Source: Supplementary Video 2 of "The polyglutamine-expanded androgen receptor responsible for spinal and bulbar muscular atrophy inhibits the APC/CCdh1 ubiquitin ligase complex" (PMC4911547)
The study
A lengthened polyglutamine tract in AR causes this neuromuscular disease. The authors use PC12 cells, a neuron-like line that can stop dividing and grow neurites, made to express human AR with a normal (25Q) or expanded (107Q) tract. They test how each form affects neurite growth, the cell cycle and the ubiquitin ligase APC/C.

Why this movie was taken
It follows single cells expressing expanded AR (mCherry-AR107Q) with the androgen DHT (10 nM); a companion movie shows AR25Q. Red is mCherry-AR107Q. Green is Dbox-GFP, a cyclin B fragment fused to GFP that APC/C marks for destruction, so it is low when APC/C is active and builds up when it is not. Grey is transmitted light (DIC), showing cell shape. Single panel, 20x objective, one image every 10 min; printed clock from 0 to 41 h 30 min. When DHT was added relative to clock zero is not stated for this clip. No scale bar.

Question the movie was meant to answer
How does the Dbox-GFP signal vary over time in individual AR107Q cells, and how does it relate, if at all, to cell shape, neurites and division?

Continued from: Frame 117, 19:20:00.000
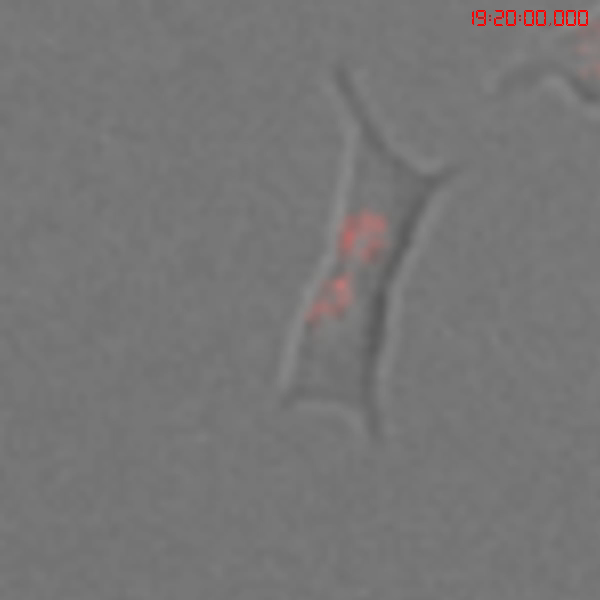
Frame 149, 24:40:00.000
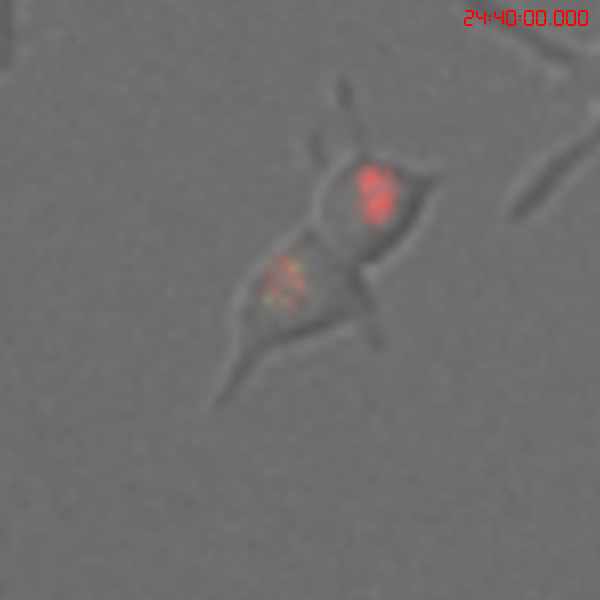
The sisters prove to be two separate cells and begin to diverge in both AR107Q and APC/C state. A constriction from 19:40 to 20:30 smooths away, but from 22:40 a border persists between them and the cell nearer the neighbour rounds up, so they were tightly adhering or overlapping throughout.

The rounding sister concentrates mCherry-AR107Q into a compact, probably nuclear patch. The signal had already risen while it was flat, by 21:20, and has about doubled since 19:20 at 22:40, which suggests accumulation beyond simple thickening, though inclusions cannot be resolved. With no Dbox-GFP, this is unlikely to be mitotic rounding; loss of adhesion or stress is more plausible.

The flatter sister's mCherry dims from 22:40 to a low at 23:50, then recovers by 24:40, so this is no lasting loss. From 24 h it shows its first faint Dbox-GFP specks, which recur with varying strength in every frame to 24:40. That is about 17 hours after the loss, perhaps because APC/C-Cdh1 is weakening near S-phase entry. The brighter sister lacks GFP, arguing against bleed-through. The flatter cell keeps a tapering process, while the rounding sister's thin stalk looks left behind by retraction.

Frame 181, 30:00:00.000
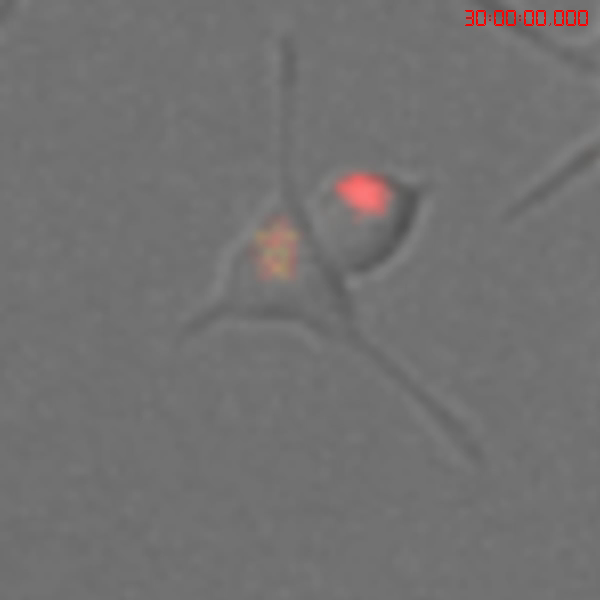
The flatter sister now grows true neurites, while its rounded sister stays round and retracts. From a stub beside the cell contact, the flatter cell extends one process away from the pair, slowly at first and fastest after 28:10, reaching roughly two cell diameters by 30 h. By 25:30 a second passes its sister and later lengthens too. Five hours of net growth, probably microtubule-supported, outlasts all the earlier probing, while the older tapering process shortens to a corner.

Dbox-GFP climbs in this cell in two stages: weak specks until about 27:30, then a roughly fourfold higher level from 28 h that persists to 30 h. Single-frame dips at 25:30, 27:20 and 29:10 also dim mCherry in both sisters, so focus probably explains them. APC/C-Cdh1 may be partly weakened, and S-phase entry fits, but rising reporter synthesis could do the same. The neurite grows fastest as the reporter increases, so outgrowth evidently does not require undetectable reporter.

The rounded sister has lost its stalk by 28:10. Its mCherry-AR107Q ends as a bright, compact mass near one side, suggesting nuclear condensation or receptor clustering. More than five hours rounded without Dbox-GFP argues against normal mitosis and favours stress. Higher AR107Q accompanies the poorer shape, but two cells cannot establish cause.

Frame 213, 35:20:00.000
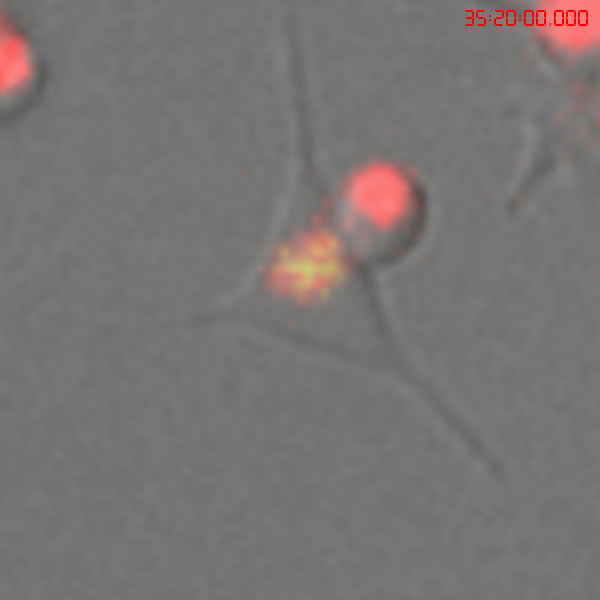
The neurite-bearing sister now accumulates Dbox-GFP while keeping its processes, so APC/C-Cdh1 is probably destroying less reporter, or synthesis has risen. The signal climbs several-fold from 30 h to peaks between about 32:30 and 33:50, then fluctuates roughly a quarter to a half below the highest values through 35:20, without rounding or division. This partial dimming is unlike the abrupt mitotic loss and may largely reflect flattening: the body was compact at the peak, and its AR107Q patch later broadens. S-phase entry or incomplete cell-cycle exit both fit. mCherry-AR107Q rises alongside, so AR107Q impairing APC/C is possible, but shared higher expression is not excluded.

The neurite that passes its sister keeps lengthening until its tip leaves the field by about 31:40, while the opposite one has almost stopped growing. The third corner process thins and re-extends, so the neurites tolerate moderate reporter.

The rounded sister loses its last point, and its AR107Q fills out from an irregular cap to a bright disc, probably its nucleus, still without detectable Dbox-GFP. High AR107Q alone therefore does not guarantee reporter build-up, although weak reporter expression could hide it. A second round, AR107Q-bright cell enters nearby, but from 34 h the neighbour's bright body also comes into view while it keeps a process, so receptor brightness does not map simply onto rounding.

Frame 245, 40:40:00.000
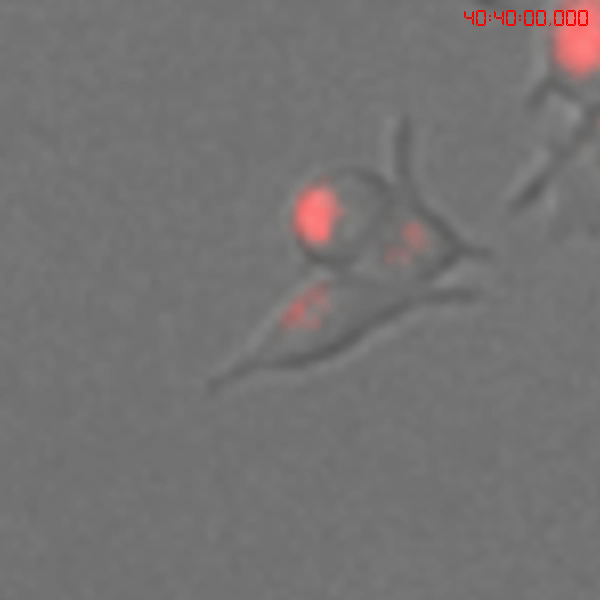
The neurite-bearing sister divides, so its Dbox-GFP build-up marked S/G2 rather than incomplete cell-cycle exit. At 35:30 its body rounds while the long neurites are still out; by 35:40 it is a ball without them, and the reporter is back near its earlier peak, so the preceding dimming was not mitotic destruction. At 35:50 mCherry-AR107Q has spread through the cell, as expected once the nuclear envelope breaks down, and only about a fifth of the reporter remains. By 36:00 two daughters lie side by side with none detectable. AR107Q signal persists through the same frames, so focus cannot explain the loss, which presumably reflects APC/C-Cdc20. About 29 hours separate the two divisions. Neurites that had lasted many hours were therefore reversible outgrowths of a cycling cell, withdrawn within ten minutes, not proof of differentiation.

The daughters respread by 36:50, each with a faint mottled mCherry-AR107Q patch, probably nuclear. By 40:40 they extend short processes while Dbox-GFP stays undetectable, as expected in G1. Evidently this AR107Q level blocks neither reporter loss nor division.

The rounded sister never divides or shows reporter; its AR107Q shrinks to a smaller off-centre mass, perhaps through nuclear condensation or cell rotation. The AR107Q-bright neighbour keeps processes, weakening the link between high receptor and rounding.

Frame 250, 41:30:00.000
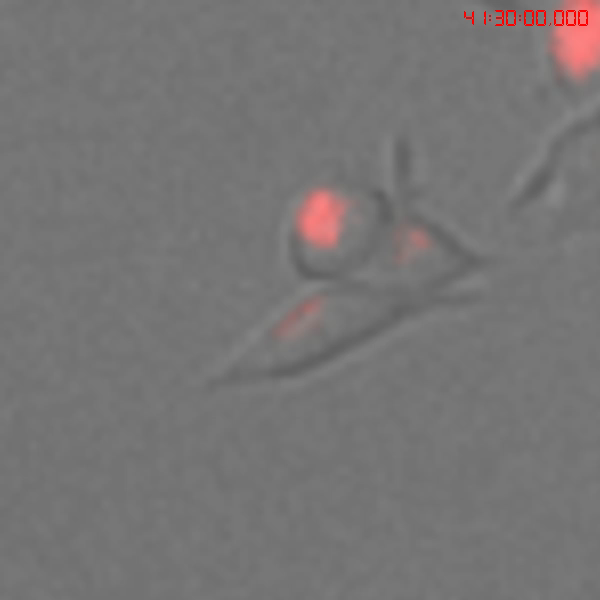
The two daughters stay in a low-APC/C-substrate state and hold their spread shape, with Dbox-GFP still undetectable about 5 h 30 min after it was lost, as expected in G1. They keep the same few processes with no net growth. The upright one stays thin and ends slightly shorter, and the body of that daughter spreads into the base of its neighbour-facing point, leaving a tapered corner. This resembles early respreading after the first division rather than renewed neurite growth.

Their mottled mCherry-AR107Q shifts between frames without a trend. In the rounded sister the bright mass stays compact and off-centre, its small shifts probably reflecting rocking or focus. That cell still shows neither reporter nor division.

In this lineage, then, Dbox-GFP follows the cell cycle in the cells that divide: it rises before division, vanishes within about 20 minutes as the rounded cell divides, and stays low for hours. Its level does not predict neurites, which coexisted with moderate reporter. One lineage cannot by itself assign any of this to AR107Q.

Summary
APC/C limits Dbox-GFP by marking it for destruction, so its level depends on both synthesis and degradation. The founder cell built up the reporter in its probable nucleus from 0 h, rounded by 6:10, lost most signal at 6:30 and was two daughters joined by a stretched bridge, without reporter, at 6:40. This fits APC/C-Cdc20 at mitotic exit, followed by APC/C-Cdh1 in G1. The daughters, tightly adhering or overlapping, probed and crawled without visible reporter until 24 h. Between 14:00 and 19:20 they accumulated mCherry-AR107Q about fivefold in two mottled, probably nuclear patches.

From 22:40 their fates separated. One rounded up with bright, compact AR107Q and showed neither reporter nor division. The other grew long neurites, regained reporter faintly from 24 h, more clearly from 28 h, and peaked at about 32:30–33:50. Its body rounded at 35:30 with the neurites still out; by 35:40 they were gone and reporter was still high, and by 36:00 it had lost the reporter and become two daughters, about 29 h after the first division. These respread, with faint AR107Q and no visible reporter through 41:30.

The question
The movie answers partly. In one lineage, Dbox-GFP follows division: it rises before each mitosis, vanishes within about 20 min as the rounded cell divides (6:20–6:40 and 35:40–36:00) and stays undetectable for hours. The rounded sister shows that rounding also occurs without reporter or division. Neurites do not map simply onto the signal: reporter-negative cells mostly made transient points, while long neurites grew as reporter returned and were withdrawn at mitosis. In the AR25Q companion, the filmed cell also lost reporter and divided at 6:40, but the followed daughter then grew lasting neurites and showed neither reporter nor division through 41:30. The contrast fits AR107Q weakening APC/C-Cdh1 and cell-cycle exit, as in neurons, where APC/C-Cdh1 holds cyclin B1 low (PMC3496556). With one lineage each, it cannot establish an effect.

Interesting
Long neurites were reversible in a cycling cell. They lasted for hours while reporter rose, then vanished within ten minutes at mitosis. This could mean that outgrowth can precede, or occur without, cell-cycle exit. I am confident of the sequence in this one cell, not its generality. Tracking many cells with an S-phase marker such as PCNA would test it.

Sisters from one division diverged. The one with more concentrated AR107Q rounded and did not divide. Receptor toxicity is possible, but rounding could itself concentrate the signal, and a bright neighbour kept its processes. The divergence is clear; its cause is a guess. Measuring total mCherry in many sister pairs, with viability and caspase reporters and AR25Q and no-DHT controls, would help.

AR107Q became visible only hours into recording, as mottled patches. This could reflect DHT-driven nuclear import, stabilisation, clustering or rising expression. The rise is fairly certain; nuclear location is less so, although the receptor spread through the cell at the second mitosis, as a nuclear protein would. Confocal imaging with a nuclear marker, timed DHT addition and photobleaching could distinguish these.

